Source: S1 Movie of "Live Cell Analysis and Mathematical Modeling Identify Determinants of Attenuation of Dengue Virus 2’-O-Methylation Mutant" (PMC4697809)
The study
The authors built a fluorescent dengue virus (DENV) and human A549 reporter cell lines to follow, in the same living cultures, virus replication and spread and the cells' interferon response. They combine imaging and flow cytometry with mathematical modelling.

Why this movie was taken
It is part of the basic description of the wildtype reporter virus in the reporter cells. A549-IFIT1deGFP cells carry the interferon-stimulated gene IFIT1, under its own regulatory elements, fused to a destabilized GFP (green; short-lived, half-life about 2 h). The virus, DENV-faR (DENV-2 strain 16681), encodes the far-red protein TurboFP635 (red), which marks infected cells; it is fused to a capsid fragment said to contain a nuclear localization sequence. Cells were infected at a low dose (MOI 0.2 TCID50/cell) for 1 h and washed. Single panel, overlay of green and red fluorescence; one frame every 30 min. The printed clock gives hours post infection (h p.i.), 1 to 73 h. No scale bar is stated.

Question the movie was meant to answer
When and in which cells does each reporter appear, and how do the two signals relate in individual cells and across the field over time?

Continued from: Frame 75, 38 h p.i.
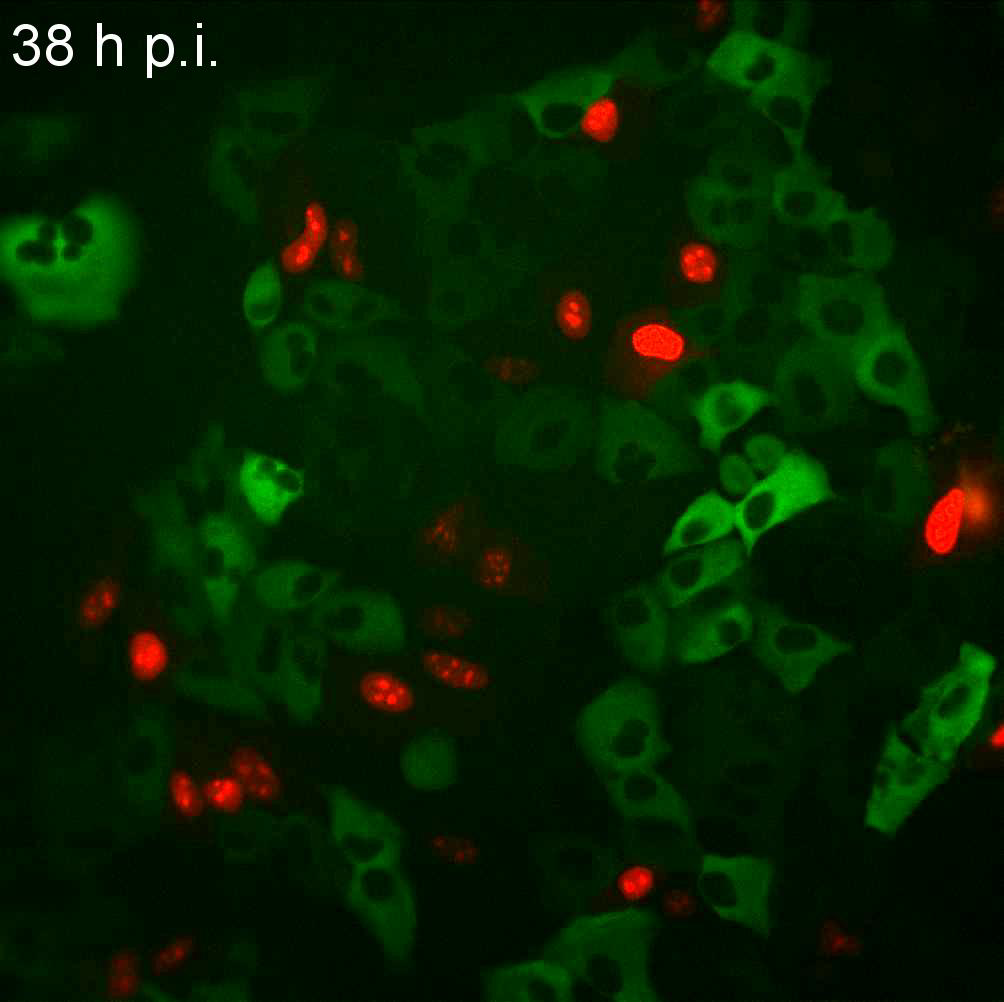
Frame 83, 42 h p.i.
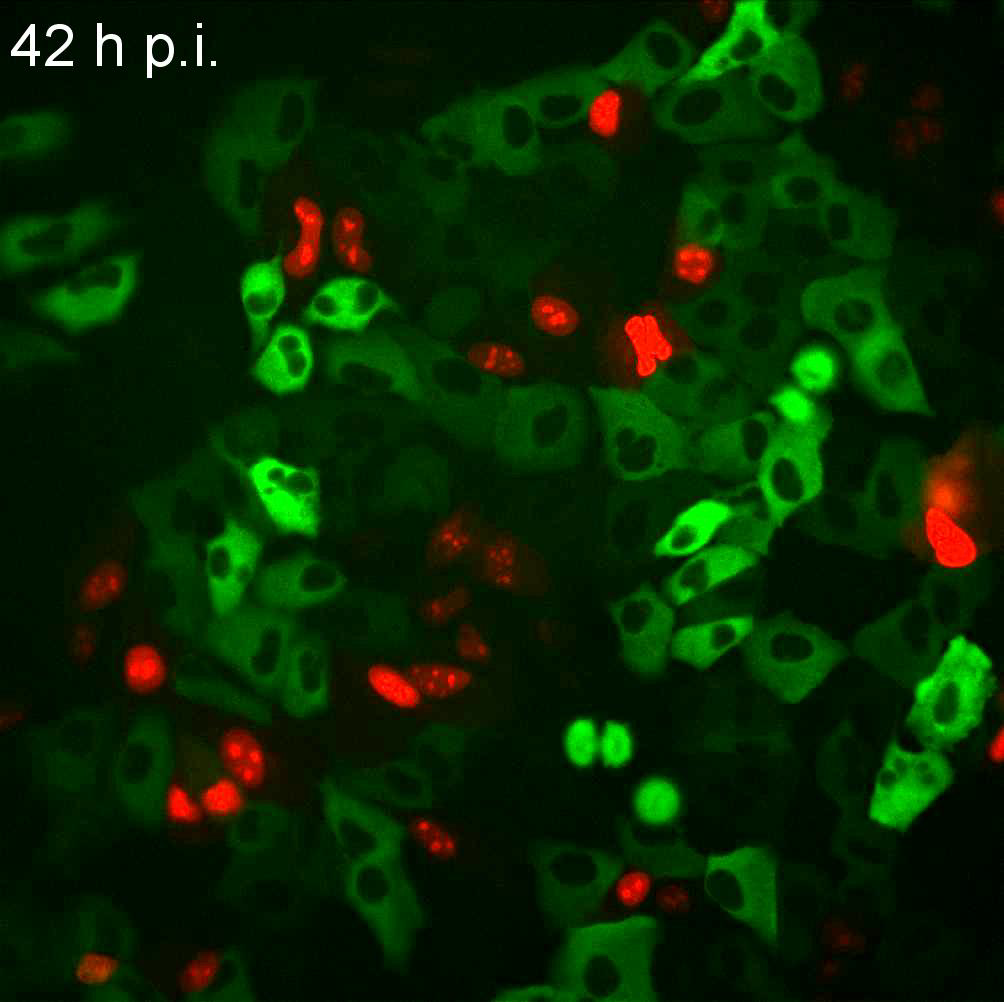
The interferon response intensifies among largely the same cells while infection keeps recruiting others. Most responders gain IFIT1-deGFP, so synthesis still outpaces its rapid turnover. Most established infected nuclei persist, and faint new ones appear, including several near the top right. First progeny could now be initiating infections, but late first-round infection remains possible.

Neither state prevents mitosis. The brightest infected cell rounds at 38 h, and TurboFP635 floods it as its nuclear envelope presumably breaks down. By 39 h it has split into two daughters with a clear gap between them; their nuclei then re-form and come to lie side by side as a lobed pair, so the daughters probably respread tightly against each other. The large responder at the left stays rounded for at least an hour before leaving two separate, spread cells. Another, low in the field, rounds and splits into a pair.

Most infected cells still exclude deGFP. One near the bottom left breaks into bleb-like fragments between about 39 and 40 h. These gather into a compact body carrying both signals against a weak responder, which is better read as a dead-cell remnant, perhaps autofluorescent from damage, than as a cell running both programmes.

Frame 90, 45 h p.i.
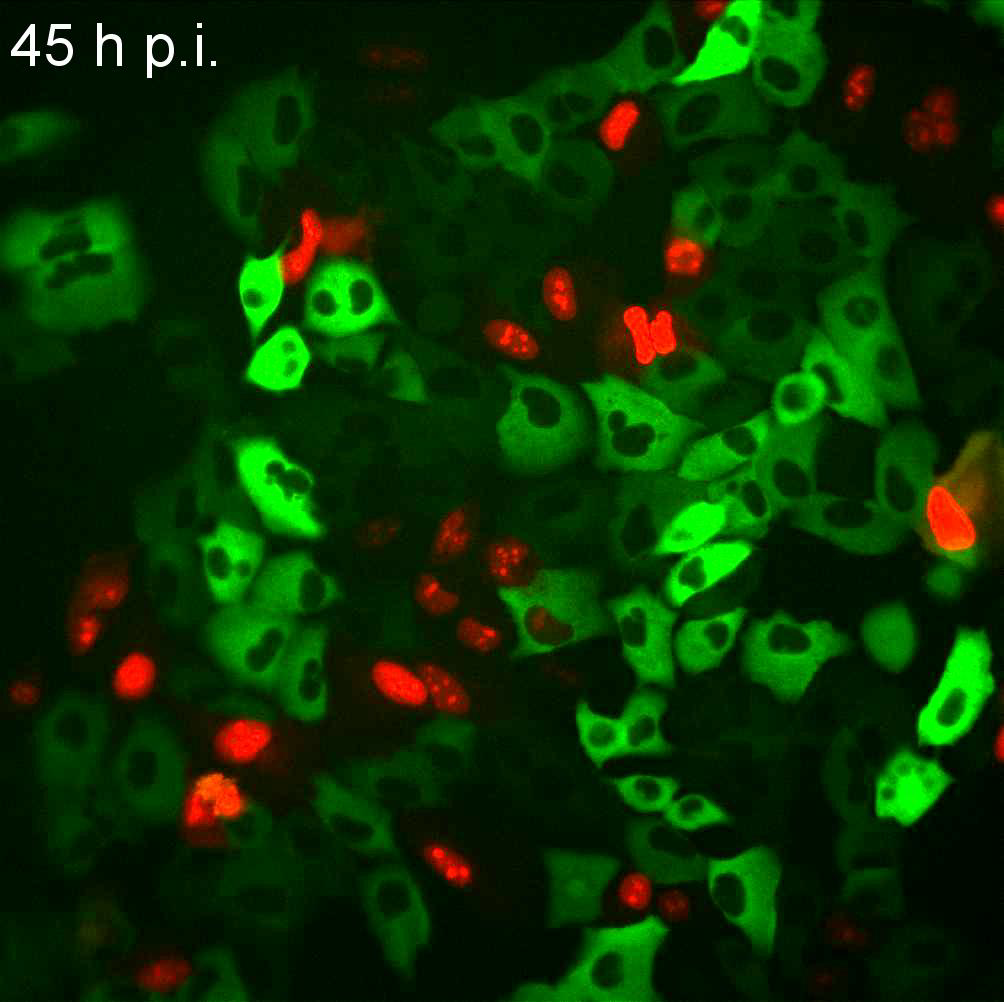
A minority of infected cells now appears to make both programmes' products. Near the centre, a nucleus with faint TurboFP635 from about 41 h gains IFIT1-deGFP in the surrounding cytoplasm from about 43 h, and by 45 h it lies in a spread cell filled with it, a convincing double-positive. Here viral protein was detectable one to two hours before IFIT1, so viral control of induction was incomplete; IRF3 or interferon could have triggered it. Most infected nuclei, including the brightening ones near the top right, still lack deGFP.

Infected cells now die in quicker succession. One near the upper left condenses and smears within about an hour from 44 h, and one in the lower-left cluster collapses into a mottled knot of blebs by 45 h; the mixed signal of that knot may be autofluorescence from damage. The compact remnant at the bottom left disperses to a blur.

Responders still divide: one round cell splits, an upper-left one rounds and splits, and two dim ones at the right round up. The left-hand daughters, clearly separate at 42 h, have respread so tightly together that they resemble one binucleate cell.

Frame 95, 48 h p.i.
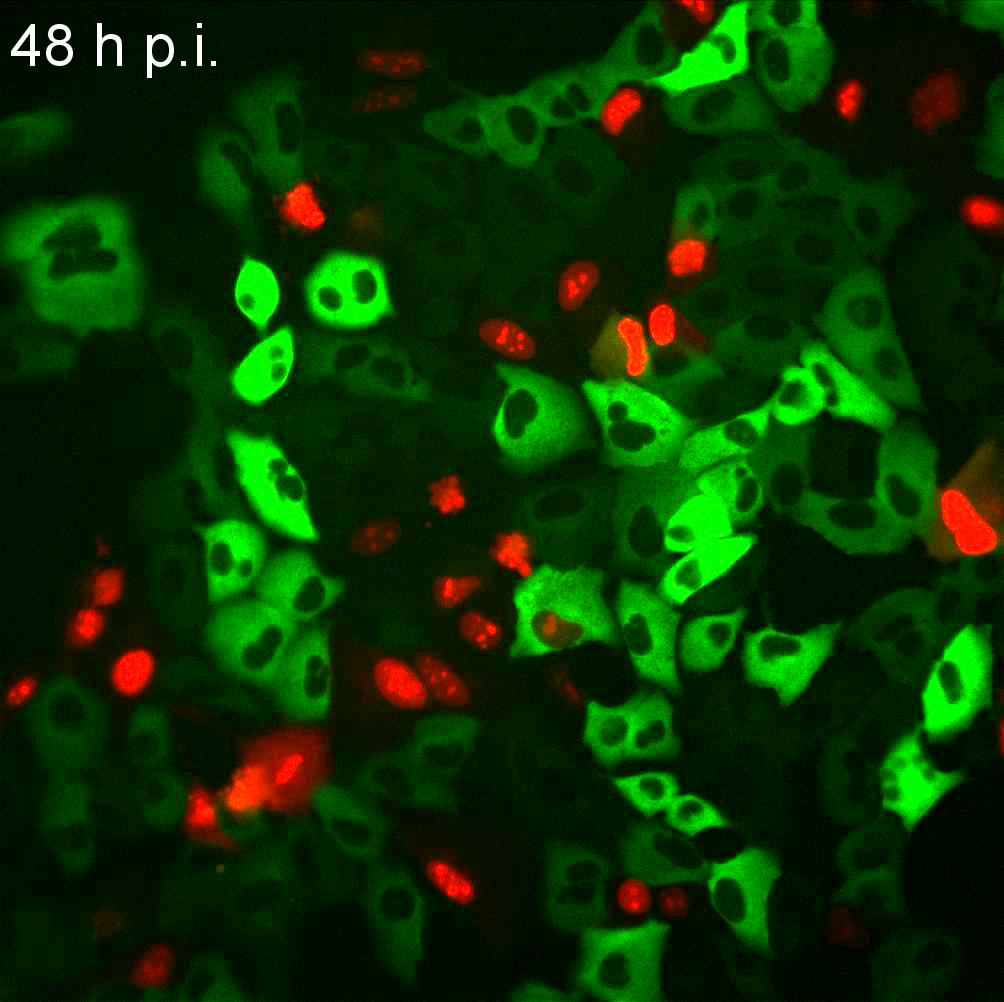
Infected cells now die in clear view, while responders keep dividing. At least four collapse into condensed or bleb-like remnants: one of the lower-left infected group by about 46 h, an elongated one at the upper left by 47 h, then two near the centre within about an hour. An abrupt collapse into blebs fits apoptosis, although no death marker confirms it. None showed obvious IFIT1-deGFP beforehand, so a visible IFIT1 response is not required for death; viral stress is one probable trigger.

The central double-positive survives and gains both signals: its nuclear TurboFP635 nearly doubles in two and a half hours while deGFP also rises. An active IFIT1 response therefore does not visibly stop viral protein accumulating in this cell. Fainter infected nuclei near the top left strengthen, so viral expression still builds in other cells.

In the lower-left infected cell, TurboFP635 floods the cytoplasm around a bright bar, consistent with mitotic chromatin, though nuclear rupture remains possible. The central pair of infected daughters now draw apart, and from about 46 h the left one's cytoplasm gains a deGFP-like signal that its sister lacks, which may be late IFIT1 or autofluorescence. Three responders round and split into pairs.

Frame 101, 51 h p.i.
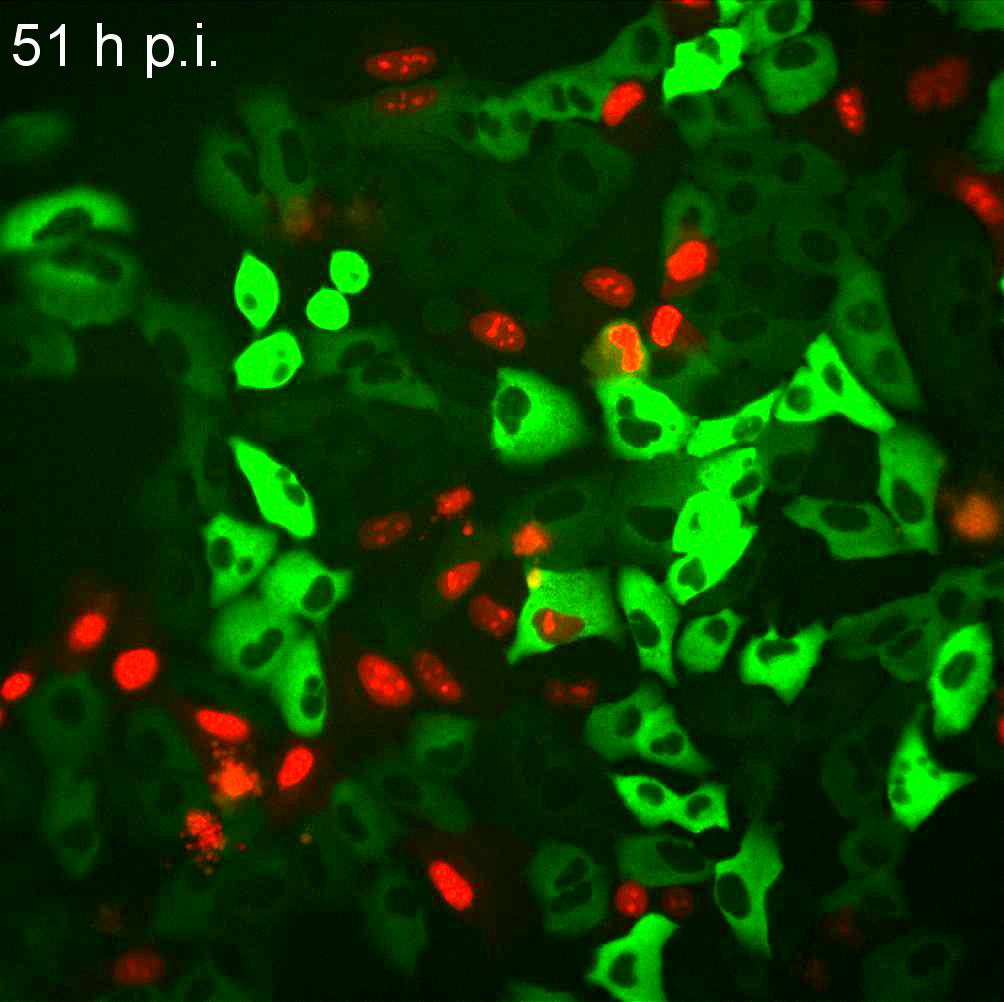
Infected and responding cells both keep dividing while viral expression and cell death continue. At the lower left, the bright bar in the flooded infected cell gives way to two separate nuclei re-concentrating TurboFP635, so mitosis rather than rupture is right. A binucleate responder near the upper left rounds at about 49 h, stays spherical for about an hour and splits into two; its nuclei probably shared one mitosis. The far-left daughters now diverge, with unequal IFIT1-deGFP.

Death takes two more infected cells. One at the lower left collapses into blebs at about 49 h and fragments. Another at the right edge, which already had mixed cytoplasmic signal, collapses within about half an hour, then persists in place as a blur, probably lifted off but still tethered.

A bleb from a dead central cell reaches the double-positive neighbour and persists at its edge, perhaps adhering or being engulfed. The left daughter of the central infected division gains a distinct deGFP rim, favouring late IFIT1 induction, although stress autofluorescence remains possible. The paired top-left infected nuclei continue brightening, and the lower one now lies in a weakly deGFP-positive cytoplasm, probably another cell in which virus preceded IFIT1, unless a neighbour overlaps it.

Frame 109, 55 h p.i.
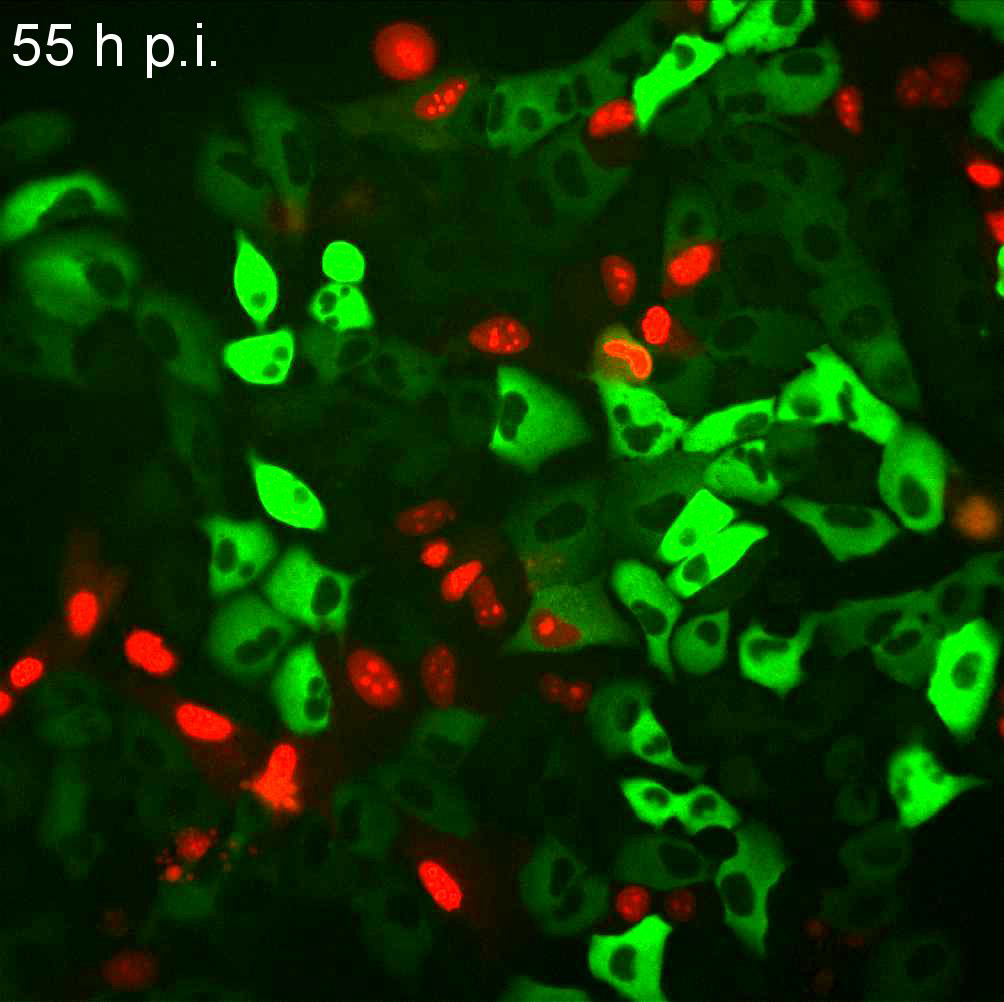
The double-positive cell near the centre now loses most of its interferon signature: its IFIT1-deGFP falls to about half of its background-corrected level between about 51 and 54 h, well below neighbouring responders, while nuclear TurboFP635 holds steady. That fall takes somewhat longer than a 2 h half-life would need if synthesis stopped at once, so synthesis has probably slowed sharply. Because its neighbours stay bright, a cell-intrinsic change such as delayed viral antagonism or translational shutdown seems likelier than interferon withdrawal, though spreading could dilute the signal.

The lower cell of the top-left infected pair moves the other way, its cytoplasm gaining deGFP around an infected nucleus. Its upper partner loses its distinct nucleus by 54 h and is a TurboFP635-filled sphere by 55 h. This fits nuclear-envelope breakdown at mitosis, though early death is possible.

Responders still divide: a weak one at the lower left rounds and splits within about half an hour. The binucleate responder's daughters differ, one staying round while the other spreads with several nuclear lobes, suggesting abnormal chromosome segregation.

Dead-cell remnants disperse or move against infected neighbours. Those touching the lower-left and central infected cells may be adhering or undergoing engulfment.

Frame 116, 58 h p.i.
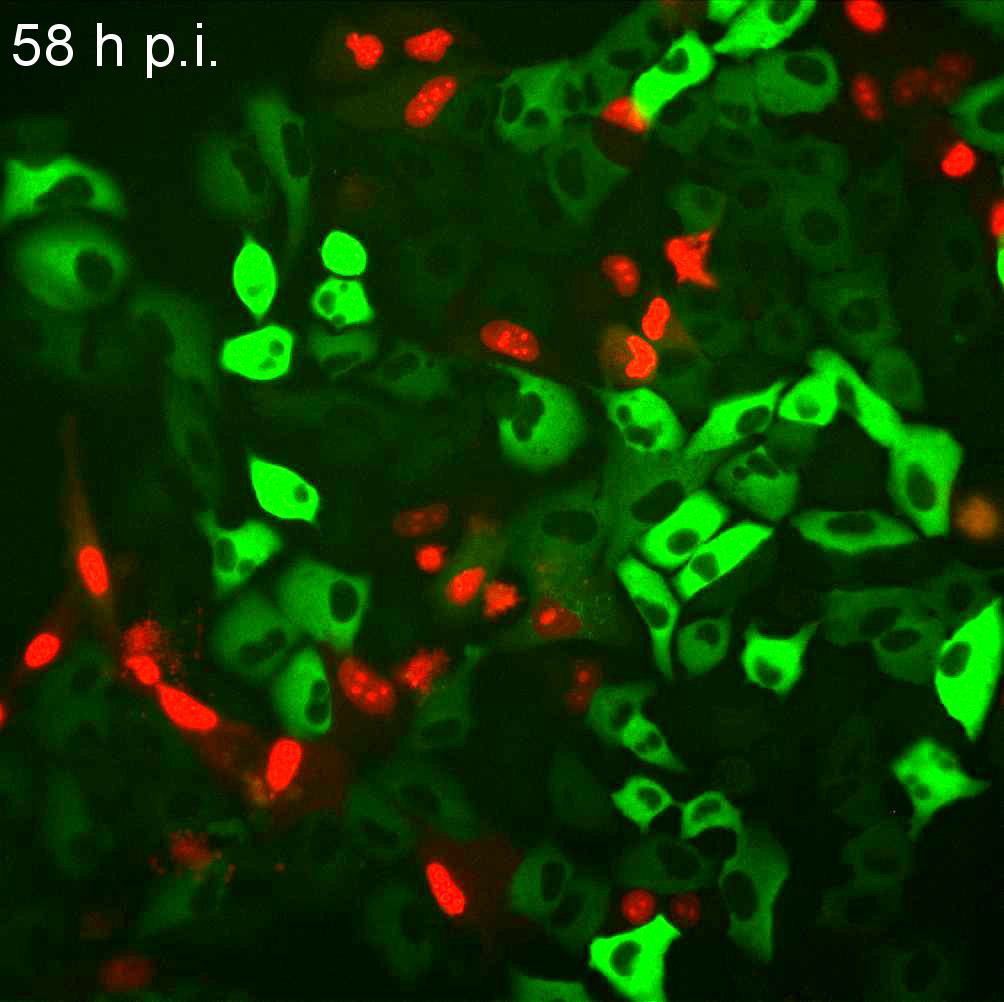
Infected-cell death resumes as a wave after a quiet interval, while bystanders largely hold their IFIT1 response. At least four infected cells collapse between about 56 and 57 h: one in the lower-left chain turns lobed and then scatters into fragments, two near the centre shrivel into ragged blebs, and one at the upper centre-right contracts into an angular remnant. The abrupt collapse again fits apoptosis. Their TurboFP635 ranged from modest to intense, so death does not simply track reporter level; time since infection may matter more.

The infected sphere at the top left is resolved as mitosis: it splits within half an hour and its daughters re-form nuclei, which become irregular, so early death was not the explanation.

The central double-positive keeps losing IFIT1-deGFP and becomes speckled, the left daughter of the central infected division loses its deGFP rim, and the deGFP around the lower top-left infected nucleus also weakens. Three infected cells fading while nearby responders stay bright strengthens a cell-intrinsic shutdown of IFIT1 synthesis, by viral antagonism or general stress. A diffuse mixed signal beside the collapsed central cells could be late IFIT1 or damage autofluorescence.

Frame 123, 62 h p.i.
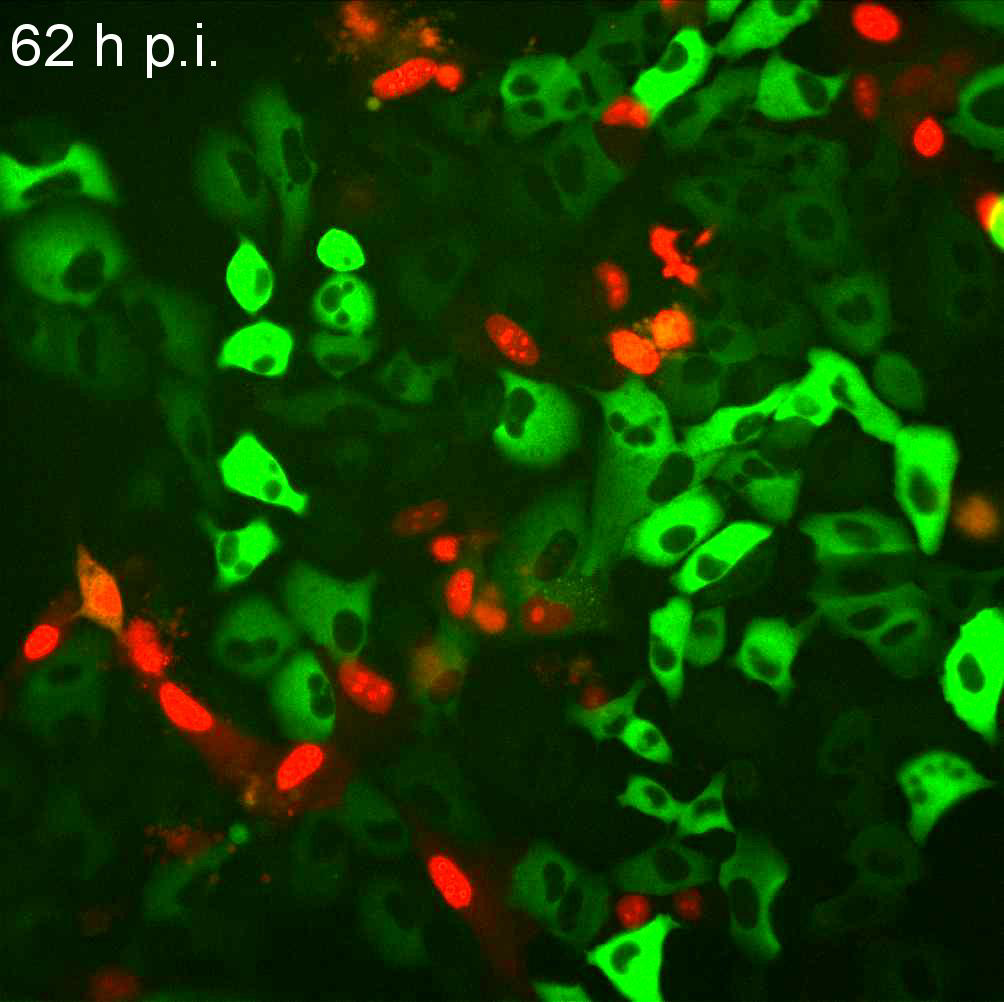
The death wave continues among infected cells, while an interferon responder near the centre now begins making viral protein. This large, spread cell already carried IFIT1-deGFP around a dark nucleus; by about 61 h faint TurboFP635 appears in that nucleus, and deGFP persists. Here IFIT1 came before detectable virus, the reverse of its speckled neighbour, so an active response did not fully protect it. It could be a late infection from nearby infected cells, or an early one long restrained by interferon.

Two of the three top-left infected cells, the recent mitotic daughters, fragment in succession by 60 h, so completing division did not secure survival. A weakly infected cell just below the speckled one breaks up at 60 h. The two infected sisters right of centre contract by 61 h, one into blebs. The lower-left elongated cell retracts its long process and fills with mixed signal, which could be late IFIT1, residual deGFP concentrated by shrinkage, leaked TurboFP635 or damage autofluorescence. Most bright responders stay intact.

